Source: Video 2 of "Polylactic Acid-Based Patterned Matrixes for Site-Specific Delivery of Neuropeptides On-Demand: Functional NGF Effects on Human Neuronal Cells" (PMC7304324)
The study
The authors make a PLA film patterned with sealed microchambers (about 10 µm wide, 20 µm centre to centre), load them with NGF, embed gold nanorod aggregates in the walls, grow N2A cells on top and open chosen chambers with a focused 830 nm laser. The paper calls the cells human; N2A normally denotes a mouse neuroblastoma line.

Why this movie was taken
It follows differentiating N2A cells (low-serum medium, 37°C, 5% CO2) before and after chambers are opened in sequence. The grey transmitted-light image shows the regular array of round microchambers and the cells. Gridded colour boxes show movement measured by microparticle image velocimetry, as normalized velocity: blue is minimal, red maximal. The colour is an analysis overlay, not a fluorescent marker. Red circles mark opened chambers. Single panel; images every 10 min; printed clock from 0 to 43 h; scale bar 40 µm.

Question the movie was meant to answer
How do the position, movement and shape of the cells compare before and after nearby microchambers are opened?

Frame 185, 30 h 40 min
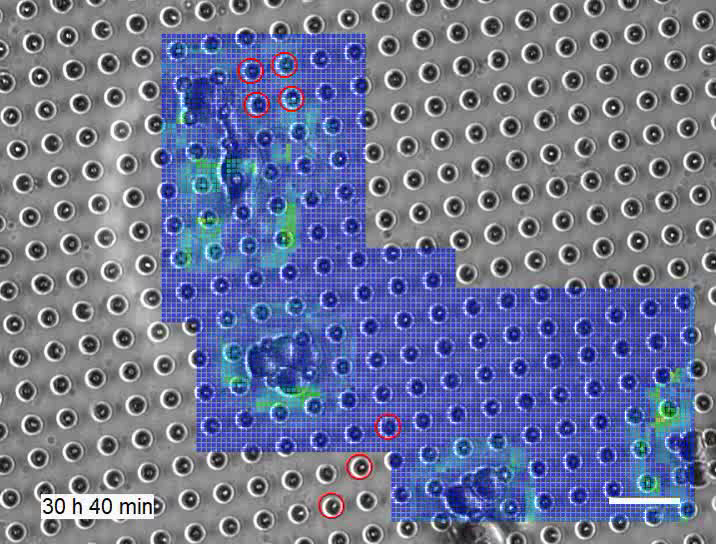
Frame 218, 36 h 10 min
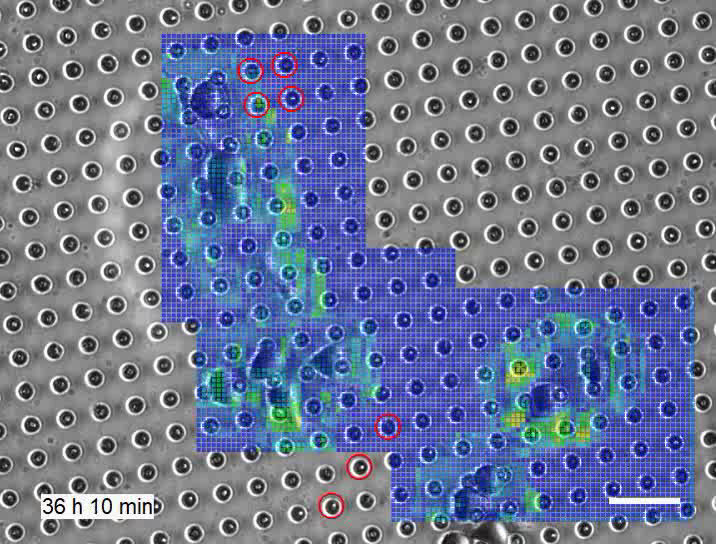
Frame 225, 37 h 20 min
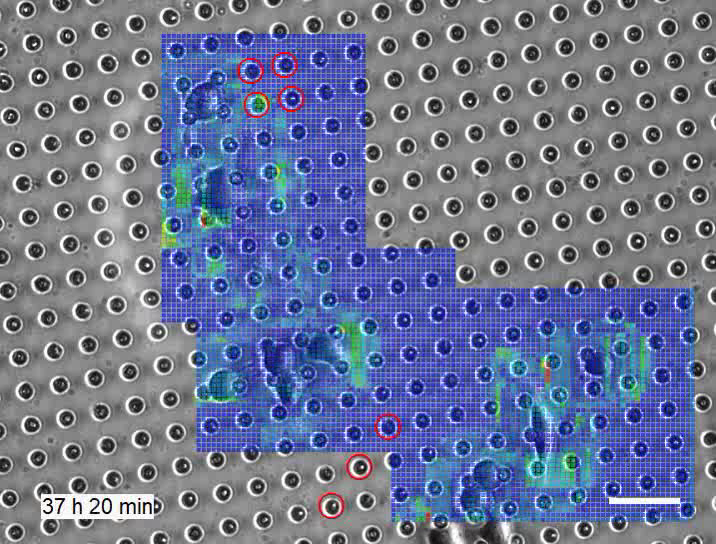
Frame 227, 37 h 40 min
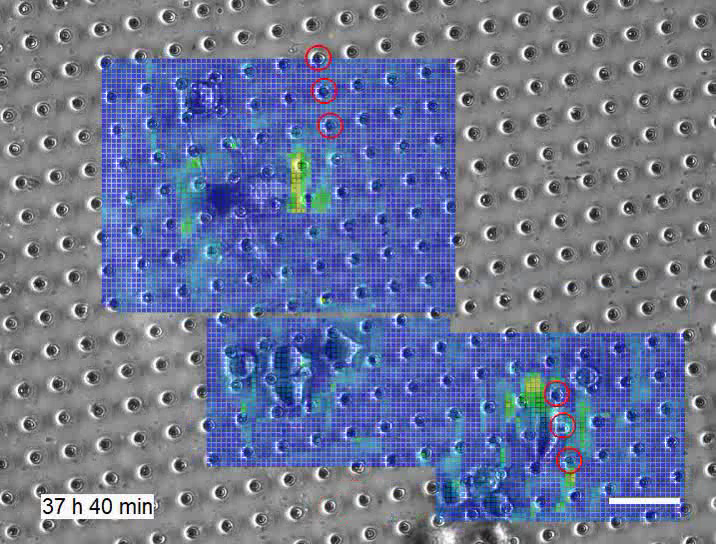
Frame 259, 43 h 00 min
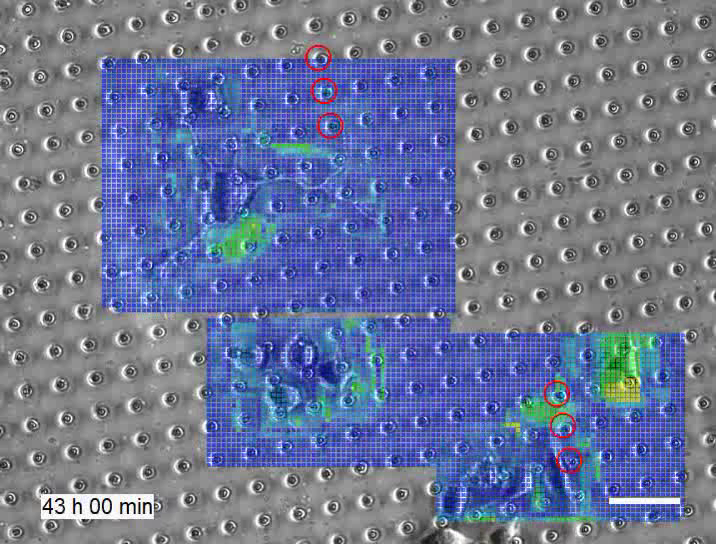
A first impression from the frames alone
Two neighbouring upper cells take opposite paths: one becomes multipolar with long processes on opposing sides, the other stays compact. Seen: after 37 h 40 min the spread upper cell grows several processes, one toward the new column that forks by 43 h and one pointing away, while its neighbour a few tens of µm off stays rounded and nearly fixed. The rounder cell sits nearer the four chambers of the second release, so outgrowth does not follow proximity to those openings. Inference: cell-intrinsic state (receptor level, cell-cycle exit, grip on the film) may decide who responds, with NGF permissive rather than directional. Opposed processes also resemble the default polarity of a differentiating cell. Timing after the third release is suggestive only, because the cell was already a spindle from about 29 h.

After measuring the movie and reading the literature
Neighbouring nerve-like cells: one branches, one stays round
In one pair of neighbouring neuroblastoma cells on a film that releases nerve growth factor, the cell farther from the opened chambers grew long branches on several sides while the nearer cell stayed compact, a mix of shapes that the paper's own cells also show without the factor.

What decides between these two cells cannot be tested here. There is one pair, one array, no empty or sealed array and no receptor or cycle marker. What follows is what can be seen.

The reader's picture holds, with corrections. By 43 h the upper spread cell has a trunk to the right that forks, a forked process to the lower left, and shorter ones upward and to its neighbour. Reaches are 33-90 µm, and the same arbor appears without the overlay in Fig 7A. The neighbour stays compact; its centre moves 2.7 µm in 5.5 h, little more than film drift.

First correction: the spread cell was elongated by 29-32 h and had a tail pointing away from the upper openings before the third release. Second: the reader left out the first release, whose chambers lie at the compact cell's own corners. Distances to the nearest opened chamber, compact against spread, are 12 and 30 µm for release 1, 31 and 59 for release 2, and 72 and 76 for release 3; only the first two separate the cells. In this pair, then, the nearer cell is the one that did not extend. This is not a rule for the field: a spindle lies against the lower third-release column.

Direction is mixed. One branch ends about 9 µm from an opened chamber and 4 of 6 tips lie on the column's side, but two of the long ones point almost directly away. Mean alignment is 0.13, no better than random (p = 0.34), in a test that would have found tight clustering. A weak bias remains possible. This is the cell the paper crops as representative of directed outgrowth in Movie 3.

Ordinary variability is the simplest account. On plain glass without NGF the paper shows round cells beside multipolar ones, and neurons are known to form a second neurite opposite the first. Cell-intrinsic choice stays an inference. The film is a serious rival: the compact cell is centred in a square of four chambers and touched by its neighbour, and pillars orient neurites. My test for tips resting on chambers found nothing (p = 0.25) but lacked a positive control.

'Opposite paths' may be too strong: another round cell became process-bearing between 37 and 43 h. In the field, 1 of 8 separable cells has a long branched arbor.

What is left as new is small: a measured caution about one showcased cell.

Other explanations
1. Lodging or contact: the compact cell sits in a square of four chambers (0.57, 0.54 of the unit cell) and is touched by its neighbour, so film shape or contact keeps it round. For: immobile over 5 h. Against: N2A cells also round up on plain glass. Main cause 0.2; not separable from the best explanation here.
2. Directed outgrowth to released NGF (authors' reading). For: up-right branch ends about 9 µm from an opened chamber; 4 of 6 tips on the column's side; new growth follows the opening by 2-5 h. Against: no clustering (p = 0.34), equally long processes point away, nearer cell silent, earlier outgrowth. As the main driver in this pair 0.12; a weak bias over many cells is not excluded.
3. Compact cell unhealthy, laser-affected or pre-mitotic. For: granular body beside two first-release chambers. Against: adherent in Fig 7A; no lysis or division seen by 43 h. 0.05; untested.
4. Compactness as a passing stage: 1 other round cell, at lower right, becomes angular with processes between 37 and 43 h, so 'opposite paths' may be a delay. Compatible with the best explanation; weakens the word 'fate'.
5. Retraction fibres or another cell's parts. Against: thick branched processes that lengthen and join the soma in raw Fig 7A. Under 0.05 for the trunks; open for the thread between the cells.

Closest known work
Nearest: PMC7304324 (opened; source). Same cells in Fig 7A and Movie 3, and Fig 5A already shows round beside multipolar cells without NGF. Not in its text: that the nearer neighbour stays compact and that the representative cell's tips do not cluster on the column. That measurement, on one cell, is all that is left as new.
PMC3173449 (opened, passages): hippocampal neurons form a second neurite opposite the first, modelled as intrinsic; same idea, other cell type, no released factor.
PMC3681759 (opened, passages): first neurite and axon orient to pillars, and neurites are described as reaching from pillar to pillar; a topographic rival in primary neurons.
PMC6873774 (opened, passages): same group's N2A cells on chamber arrays with glutamate; neurites form without NGF cargo; no such pair found in the passages read.
PMC7679337 (not opened, abstract opening only): TrkA-pathway neuritogenesis in Neuro2a, called mouse.

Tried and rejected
Tips on chambers: six tips lie a mean 6.8 µm from the nearest chamber against 7.5 µm for random points (p = 0.25); this went against chamber-to-chamber growth, but no positive control was run, so it is inconclusive. Tips aimed at the third column: no excess (p = 0.34), positive control passed. Release 3 as a separator of the two cells: fails, compact nearer in only 75% of draws. Dark-spot tracking jumps for the spread cell before frame 204, so early step sizes were dropped. Overlay colour was not read as absolute speed (normalized, coarse windows). Process tracing before 37 h was blocked by the overlay; Fig 7A was used. Searches for Neuro2a responder fractions found no direct match. Supplementary Fig 2 could not be displayed.

